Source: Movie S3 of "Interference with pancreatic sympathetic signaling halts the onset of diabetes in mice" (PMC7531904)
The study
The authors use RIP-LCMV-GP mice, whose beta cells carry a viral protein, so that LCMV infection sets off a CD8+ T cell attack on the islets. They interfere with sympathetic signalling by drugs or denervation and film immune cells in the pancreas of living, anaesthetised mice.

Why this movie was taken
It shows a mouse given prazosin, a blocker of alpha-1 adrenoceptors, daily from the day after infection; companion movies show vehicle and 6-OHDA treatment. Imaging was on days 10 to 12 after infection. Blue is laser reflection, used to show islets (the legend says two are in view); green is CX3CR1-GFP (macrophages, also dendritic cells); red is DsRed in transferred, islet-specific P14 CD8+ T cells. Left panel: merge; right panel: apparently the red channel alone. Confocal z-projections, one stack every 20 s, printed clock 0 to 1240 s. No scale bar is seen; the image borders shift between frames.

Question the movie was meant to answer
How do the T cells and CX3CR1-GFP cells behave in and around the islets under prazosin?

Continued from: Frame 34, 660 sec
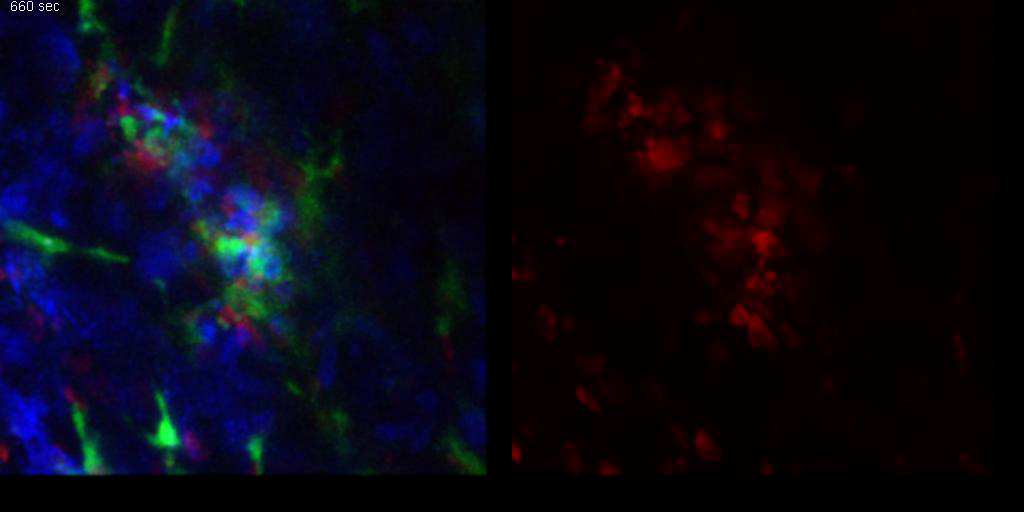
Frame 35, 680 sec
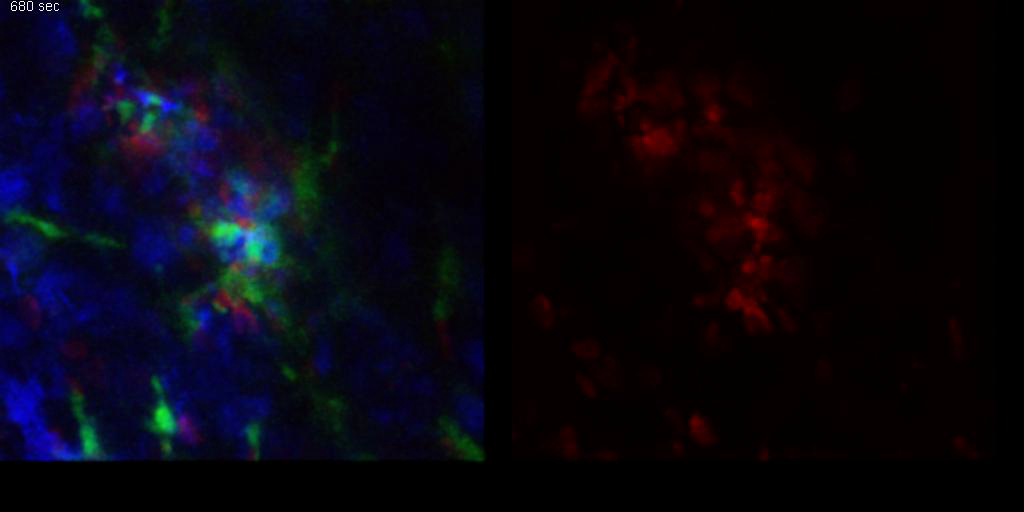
The P14 T cells and CX3CR1-GFP cells remain in the same neighbourhoods, while the rounded T cell continues its approach. Its bright lobe advances along the triangular GFP cell's flank and the gap is now about a tenth of a cell, less than half that at 640 s. Because the T cell is narrow and bright-ended, this looks like directed protrusion toward the partner. The islet and both populations otherwise shift together with the image edge, again as tissue motion or its correction, not migration.

The T cell at the tip of the neighbouring GFP process loses about half its signal, leaving a faint elongated body about half a cell nearer that GFP cell's body. DsRed, GFP and reflection fall by only about a sixth elsewhere, so a depth change contributes but probably does not explain it all: the tip end may have retracted or tilted away. The side arm of the GFP cell fades, more likely by lost focus than retraction.

In the nearby islet end, the T cells' oblique extensions persist for a third frame, strengthening the case for real elongation in cells that stay attached. At the opposite end, T cells look more strand-like above the persisting broad mass, but the depth change could produce this without any remodelling.

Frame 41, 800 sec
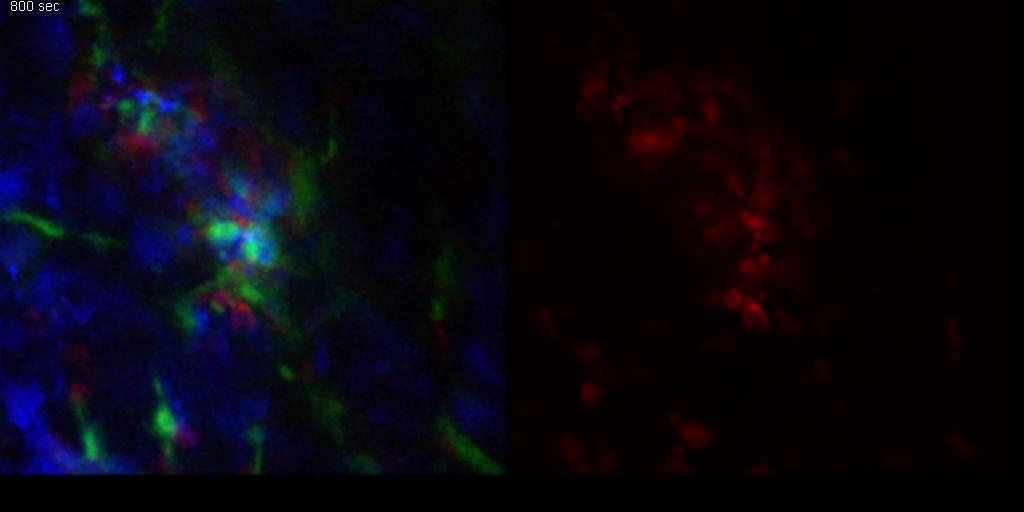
The rounded P14 T cell closes on its CX3CR1-GFP partner and holds contact in projection. Its bright lobe meets the flank of the triangular GFP body at 700 to 720 s and lies flush against it through 740 s. From about 760 s the T cell broadens, its bright end fades, and it slides down the flank while a lobe still overlaps the GFP body at 800 s. A polarised T cell pressing on a possible antigen-presenting cell could be scanning it, but a lobe above or below would look similar in projection and no reporter shows signalling.

The T cell at the tip of the neighbouring GFP process gradually gives up its elongated form, becoming compact and rounded by 780 to 800 s without leaving the tip. Its signal recovers only partly, and its rounding suggests a protrusion withdrawn by actomyosin contraction.

In the nearby islet end, the oblique T-cell extensions become a more forked outline while their base stays put, consistent with continued probing. The separate GFP cells hold their bodies and main processes, so the T cells supply most of the visible movement.

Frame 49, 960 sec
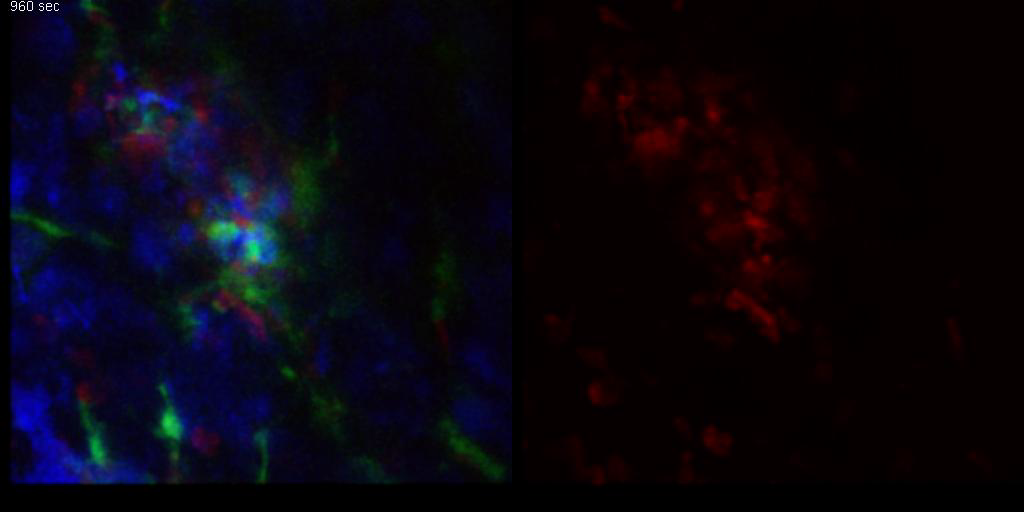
The P14 T cell beside the triangular CX3CR1-GFP cell gives up the contact it closed by 720 s. Its lobe overlaps the GFP body until about 840 s; then the cell moves steadily away, opening a gap of nearly half a cell width by 960 s and becoming compact. Its centre travels more than half a cell width beyond the movement of nearby T cells, so tissue motion or channel offset does not fully explain it. Slow crawling with release of adhesion is likely, and the overlapping lobe was probably its trailing end by then.

The T cell at the neighbouring GFP process stays at the tip, so association persists there. In the nearby islet end, the forked T-cell outline gradually becomes one long oblique body reaching outward. This suggests polarisation, though merged profiles cannot be separated reliably. A small round T-cell profile also becomes distinct beside the brightest islet GFP bodies. The GFP cells keep their bodies in place; local departure belongs to the T cell.

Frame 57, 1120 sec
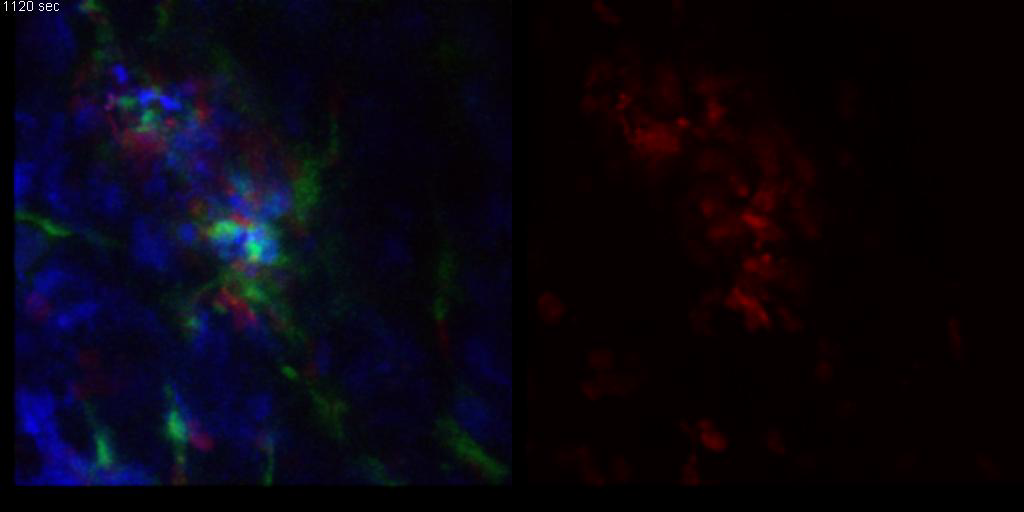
The P14 T cell beside the triangular CX3CR1-GFP cell reverses its departure. From about 1020 s it draws out a lobe toward the GFP body, closing most of the gap by 1040 to 1060 s and keeping the lobe there through 1120 s while its rear stays put. My reading at 960 s of released adhesion was therefore too final: the cell more likely swings back and forth around one partner, by actin-driven protrusion, although overlap in depth could mimic renewed contact.

At the neighbouring GFP process, the other T cell holds the tip until 1040 s and is largely gone from it by 1060 s, leaving diffuse profiles alongside. The tip and other T cells keep their brightness over that step, so the cell itself probably moved off or sank. In the nearby islet end, the long oblique T-cell outline shortens and forks again by 1040 s, so that polarisation did not become travel.

In the exocrine tissue under the long GFP process, a small T-cell profile with a faint tail fills out into a rounded body while advancing about half a cell length along the rim of a reflective lobule, probably an acinus. The surrounding tissue does not shift, so this is slow crawling. The separate GFP bodies stay fixed.

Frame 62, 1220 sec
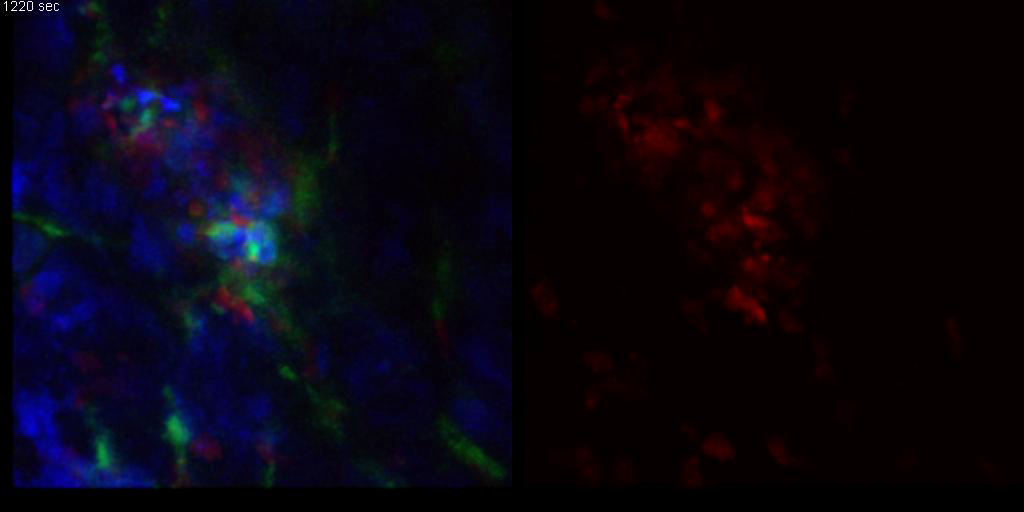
The P14 T cell beside the triangular CX3CR1-GFP cell withdraws again. Its lobe still reaches the GFP body at 1140 s, but from about 1160 s it shortens and a gap opens, leaving a compact, wider T cell by 1220 s. The GFP body stays put, so the T cell makes the movement, probably by retracting its protrusion through actomyosin contraction. This supports repeated probing around one partner, though the final separation could still become departure.

A faint DsRed spot is back at the tip of the neighbouring GFP process from about 1140 s, so the T cell there may have sunk rather than left. At another GFP process nearby, a T cell grows more distinct, by approach or by rising into the imaged depth. In the exocrine tissue, the T cell that had recently become rounded turns narrower and more angular from about 1180 s as it creeps another third of a cell along the lobule's rim, toward a fine GFP process. In the islet, the small round T cell keeps its place beside the brightest GFP bodies, and the forked cells at the nearby islet end keep their base. The infiltrate thus remains restless but mostly local; nothing here isolates prazosin's contribution.

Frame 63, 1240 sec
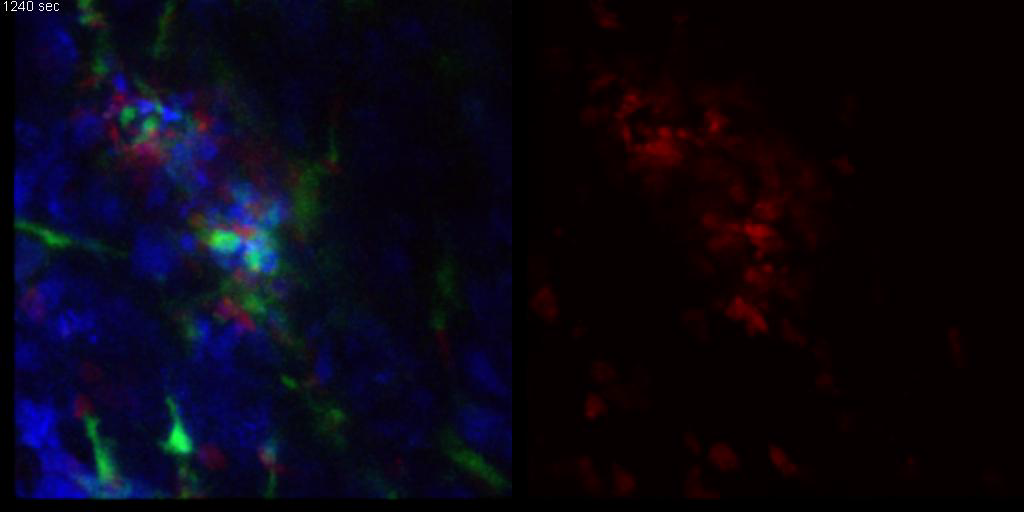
The P14 T cells end the movie mostly held in and around the islet, and the last 20 s clarify one association. At the tip of the GFP process beside the triangular CX3CR1-GFP cell, a compact T cell stands out again where one had faded at 1060 s and left only a weak spot from 1140 s. GFP processes sharpen across the field at the same time, so a return to the imaged depth explains this best. Lasting association is now likelier than detachment, although a replacement cell is possible.

The T cell beside the triangular GFP cell keeps its gap and becomes slightly more oval; its retraction has held, but it has not travelled away. At the far islet end, T cells appear as a clearer ring around GFP bodies, probably existing crowding brought into focus. The exocrine T cell ends close to a fine GFP process, about one cell length from where it was at 960 s, so slow travel is possible outside the islet.

Over 1240 s, T cells mostly remodel and probe locally around GFP cells that stay put. Antigen-driven arrest could explain this, but one treated mouse cannot show prazosin's effect.

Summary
RIP-LCMV-GP beta cells carry the antigen that P14 CD8+ T cells recognise, and CX3CR1-GFP macrophages or dendritic cells may also present it. The infiltrate is established at 0 s. Until 500 s, T cells mostly change shape in place, and a rounded T cell outside the islet stays beside a triangular GFP cell. At 520–540 s the DsRed pattern shifts as a block and is back in register by 560 s. This is motion or channel misalignment, not migration. From 600 s probably the same T cell polarises toward the triangular GFP cell, lies against it at 720–840 s and pulls away by 960 s. It reaches back at 1040–1140 s and withdraws again by 1220 s. A neighbouring T cell sits at a GFP process tip from 0 s, dims at 680 s, rounds up by 800 s, nearly vanishes at 1060 s and is clear again at 1240 s. An exocrine T cell crawls about one cell length from 960 to 1240 s. GFP cell bodies outside the islet stay put. Actin-driven probing by T cells held by adhesion or antigen is probable but not measured.

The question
The movie answers partly. Under prazosin, P14 T cells remain clustered in and around the islet, mingling with CX3CR1-GFP cells and remodelling more than travelling; GFP cells outside look sessile (compare 0, 400, 680 and 1240 s). Lasting and changing associations both appear (0–500 s and 600–1220 s). Contacts at 520–540 s cannot be counted. Detection settings step at 400 s, so brighter GFP then is not biology. Overlap in depth, merged profiles and shifting focus prevent reliable speeds or contact times in the dense islet. The companion movies give a rough comparison: over about two minutes the DsRed pattern largely persists in the vehicle movie (correlation 0.82) and here (about 0.84), but less in the 6-OHDA movie (about 0.4). That movie differs in noise, zoom and cell density, so this is no evidence of a drug effect; several mice and islets must be tracked. Local retention agrees with antigen-specific CD8+ T cells being arrested over 80% of the time in islets of another model (PMC5778106), though a review describes P14 cells moving freely in and out of islets (PMC4983548). No killing is visible.

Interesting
1. One T cell outside the islet repeatedly approaches and withdraws from one GFP cell (600–1220 s), leading with a bright lobe. It may be tethered and rescanning its partner. Confident in the movement, low in the cause. Test with 3D tracking, a T-cell calcium reporter and MHC class I blockade.

2. T cells form a ring around GFP bodies at the far islet end, clearest at 1240 s. This could be a local niche for antigen presentation or retention. Low confidence, because focus sharpened then and projection can create rings. Test with unprojected stacks, and CX3CR1+ cell depletion followed by T-cell tracking.

3. A lone exocrine T cell creeps along the rim of a reflective lobule toward a fine GFP process (960–1240 s), while T cells in the islet hold their sites. Exocrine tissue may permit slow travel that the islet stops. Confident in the movement; one cell cannot support the contrast. Test by tracking many T cells inside and outside islets, with vessels and matrix labelled.

